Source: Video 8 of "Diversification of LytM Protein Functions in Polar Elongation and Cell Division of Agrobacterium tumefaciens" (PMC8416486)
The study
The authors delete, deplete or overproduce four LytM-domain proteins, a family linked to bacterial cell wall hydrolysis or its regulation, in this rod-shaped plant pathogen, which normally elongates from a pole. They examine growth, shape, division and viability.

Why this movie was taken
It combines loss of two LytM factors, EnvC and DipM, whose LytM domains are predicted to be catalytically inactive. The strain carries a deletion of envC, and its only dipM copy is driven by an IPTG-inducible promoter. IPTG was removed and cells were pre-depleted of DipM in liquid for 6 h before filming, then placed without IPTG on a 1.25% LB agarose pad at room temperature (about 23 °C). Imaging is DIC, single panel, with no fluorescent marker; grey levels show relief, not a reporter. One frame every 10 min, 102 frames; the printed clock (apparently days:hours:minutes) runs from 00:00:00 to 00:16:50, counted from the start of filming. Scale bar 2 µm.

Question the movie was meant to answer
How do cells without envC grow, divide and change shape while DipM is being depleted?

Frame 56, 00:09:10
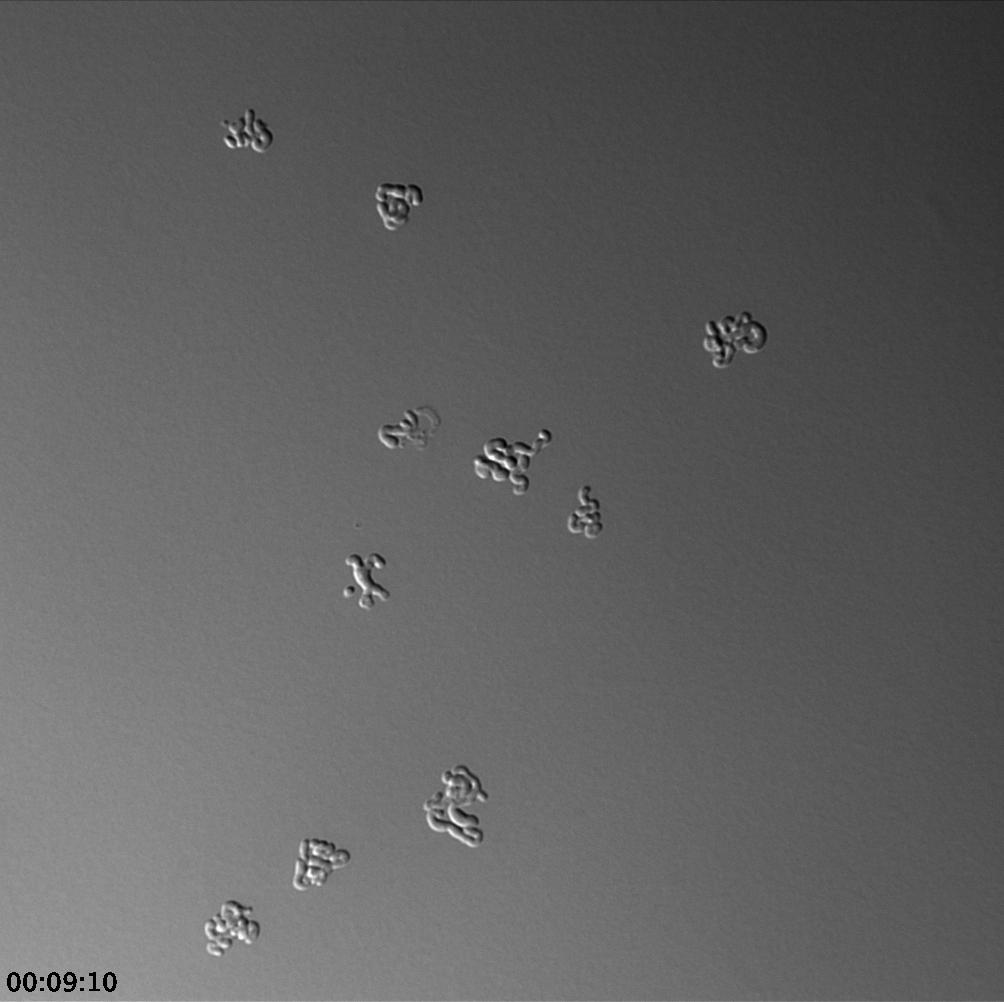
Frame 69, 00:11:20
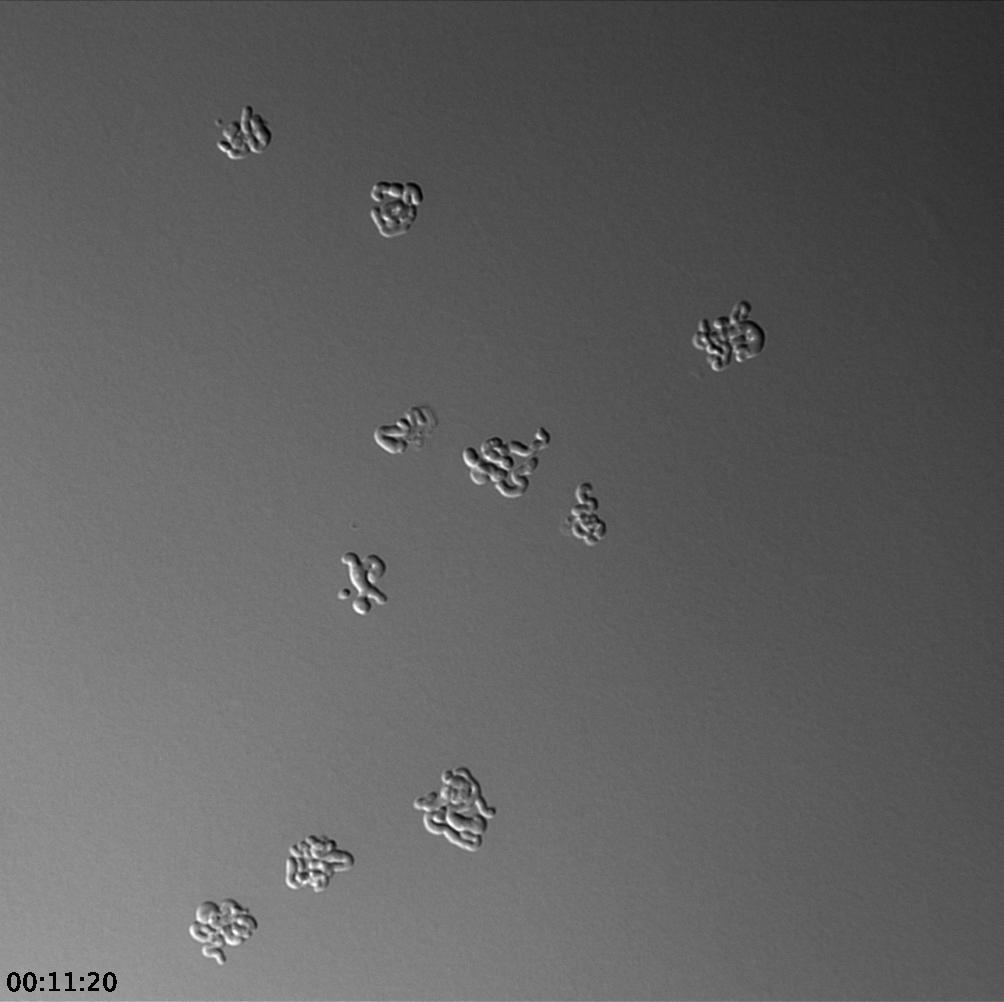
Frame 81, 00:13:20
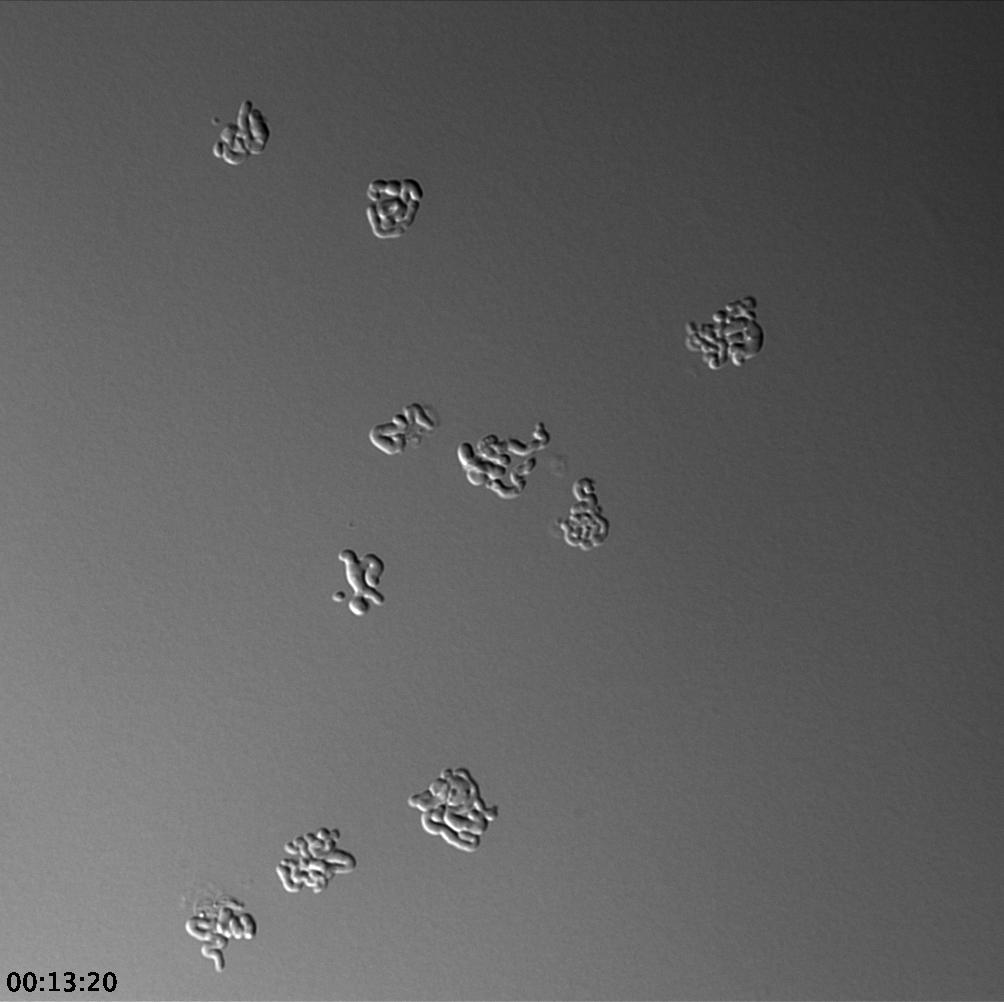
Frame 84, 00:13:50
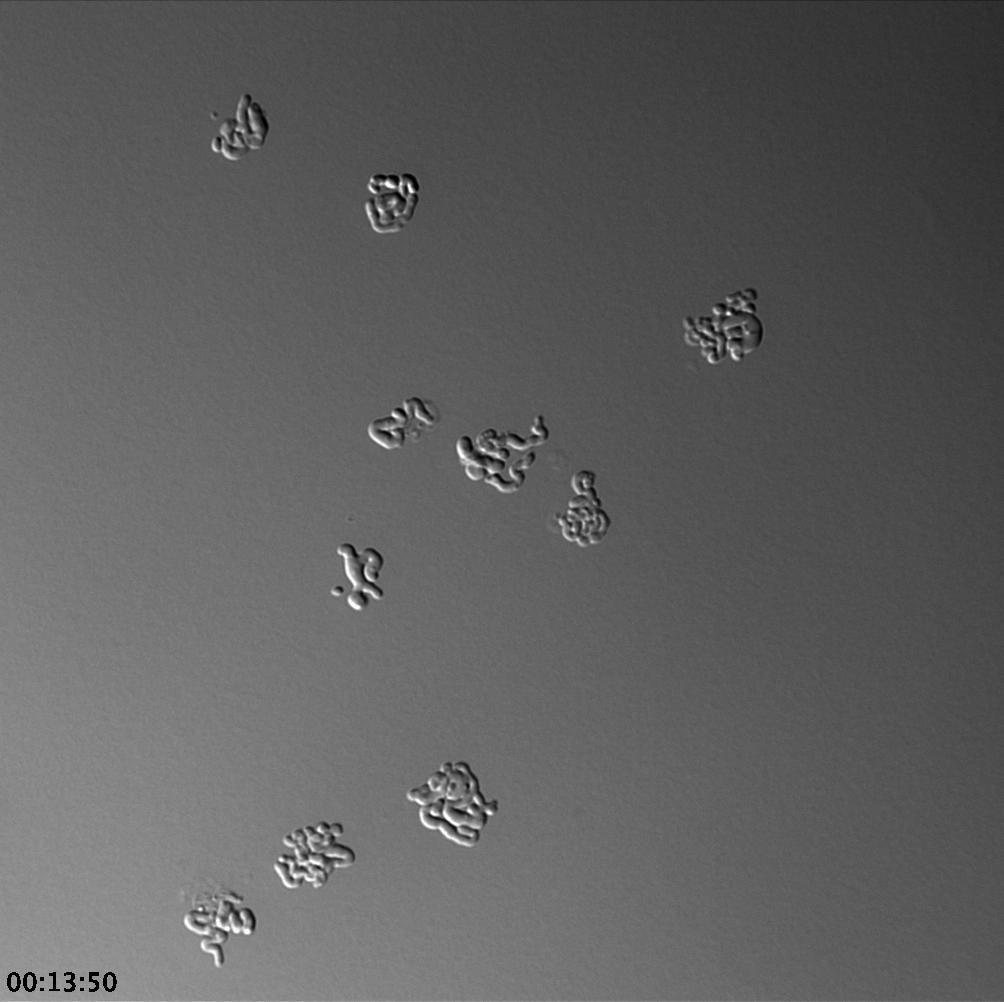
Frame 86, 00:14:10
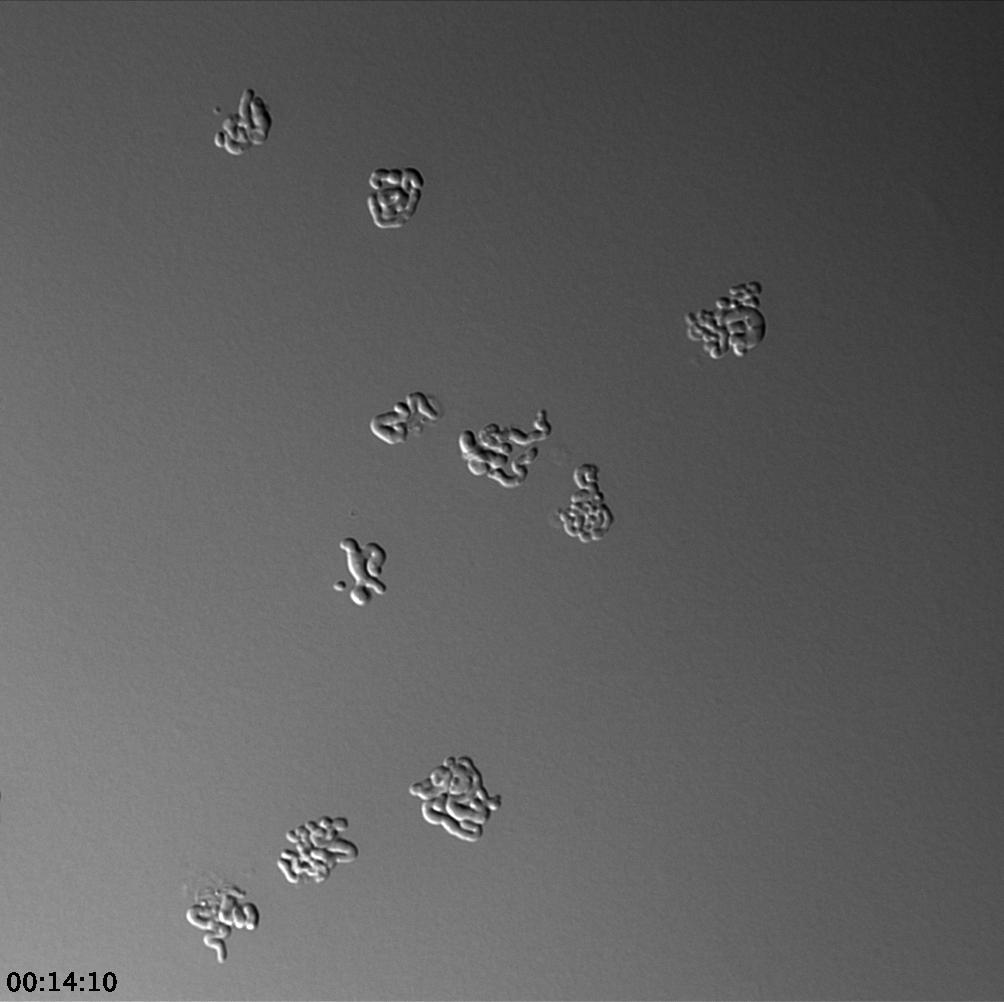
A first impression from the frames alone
Bursting is confined to single compartments of clusters that never came apart. Seen: one part of a cluster loses relief (about frames 49-52, by 63, 69-70, 86-88) while touching lobes stay sharp, and often keep growing, for hours. Established: connected cytoplasm should lose turgor together. Inference: inner membrane and septal closure often succeed, and the step that fails is cutting of the outer wall or invagination of the outer membrane, leaving sealed cells in a shared envelope. This would move the block from constriction to late separation. Survivors could instead be fully separate cells held only by crowding.

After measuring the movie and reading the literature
Part of a bacterial cluster bursts, neighbours survive
In four of four measured bursts of these misshapen bacteria only part of a clump died while touching parts survived, but one burst seen in a wild-type clump of normally separate cells looked the same, so this does not show cells trapped in a shared wall.

What the interpretation needs, a test of cytoplasmic connection and images of membrane and wall, cannot be had from a DIC movie. It remains untested, and the nearest control goes against using these pictures as evidence for it.

The observation itself is real. In 4 of 4 measured events, in 4 of about 10 groups, the relief of the dying part falls to background within one or two 10-min frames (49-51, 62-63, 69-70, 86-88) while touching parts change by 15% or less; dead shares are 15-53%. Survivors clearly enlarged afterwards in 3 of 4 groups. Ghost outlines and sharp neighbours exclude focus and drift. The dying unit is often multi-lobed rather than one compartment: a bulge, arc and satellite go together in the left group, a body, side chain and arc in another.

Independent death suggests no shared cytoplasm. It says nothing about a shared wall or outer membrane. In wild type, 1 of 1 burst in a tight microcolony spared every neighbour (frames 35-36), so separate sisters can give the same picture. Delta-envC colonies, reported free of separation defects, are equally compact. One checked event each with DipM depletion alone and with delta-amiC was also partial. The pattern is therefore not special to this strain.

In the one group I could partly trace, the rod kinks at its constriction at frames 20-22 and grows from the junction, which fits completed division. Evidence against leaning on this: in Video 7 two parts joined at a visible junction lost relief in the same step, so a constriction need not be a finished division. Also, in Video 4 a joined-looking branch outlived the first burst and was gone by frame 186, and survivors of the left group dipped 15%. Linkage in some clusters is not excluded.

The source paper asked this question for DipM depletion and reports no internal compartments by thin section, concluding an early division block; I read this in the text and saw Figures 5 and 6, but did not open the supplementary TEM pages. Figures 5A and 6B show ghosts beside intact cells. I found no sections of the double strain, so a chain state like that of E. coli lacking EnvC and NlpD stays open at about 12%. Separate, crowded, branched cells bursting one by one is the more likely account, about 80%. The proposed shift of the block to late separation is not supported.

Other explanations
1) Sealed cells joined by wall or outer membrane (the first reader's reading). For: touching lobes, little dispersal, the Video 4 delayed branch, the E. coli envC nlpD precedent, no double-strain TEM found. Against: the same picture in 1 wild-type event means it is not diagnostic; TEM argues against it in each single strain. Untested here; about 0.15. 2) Continuous cytoplasm with local or resealed failure. For: A's 15% survivor dip and the delayed branch in Video 4. Against: full collapse of the dead part in 10-20 min with survivors within 15%. About 0.04. 3) Focus, drift or display artefact. Against: sharp neighbours in the same frames, ghost outlines and debris. Below 0.01. Mixtures of separate and linked cells are possible.

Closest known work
Nearest opened: PMC8416486 (source). Same movie and strain; lysis and branching reported, ghosts beside intact cells pictured, chain hypothesis rejected in single strains. Left as new: only a measured description of partial bursting in 4 clusters. PMC5533458 (opened, passages): E. coli lacking EnvC and NlpD makes chains joined by shared septal wall and partly constricted outer membrane; same protein families, different organism, no compartment-by-compartment lysis test in the passages read. Abstracts only, not opened: PMC5900048 (loss of FtsZ in A. tumefaciens halts separation and lyses cells), PMC5607218 (Caulobacter delta-ftsE chains), PMC10336132 (Caulobacter DipM and autolysins). Uehara 2009, Goley 2010 and Howell 2019 known only through the source paper.

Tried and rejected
Focus, drift and repeated frames. First lysis detector gave false hits at edges and a stage jump; the second found A, B, D but missed C, so cross-movie counts are rough. First batch registration gave no output. Tracing dead and surviving lobes to a division failed in B, C and D because lobes overlap, and in A the satellite and upper-right survivor stay uncertain. First crops clipped some groups, replaced by checks. Searches for compartment-wise lysis of bacterial chains found nothing relevant; searches did not return the 2019 FtsZ/FtsA/FtsW depletion paper.

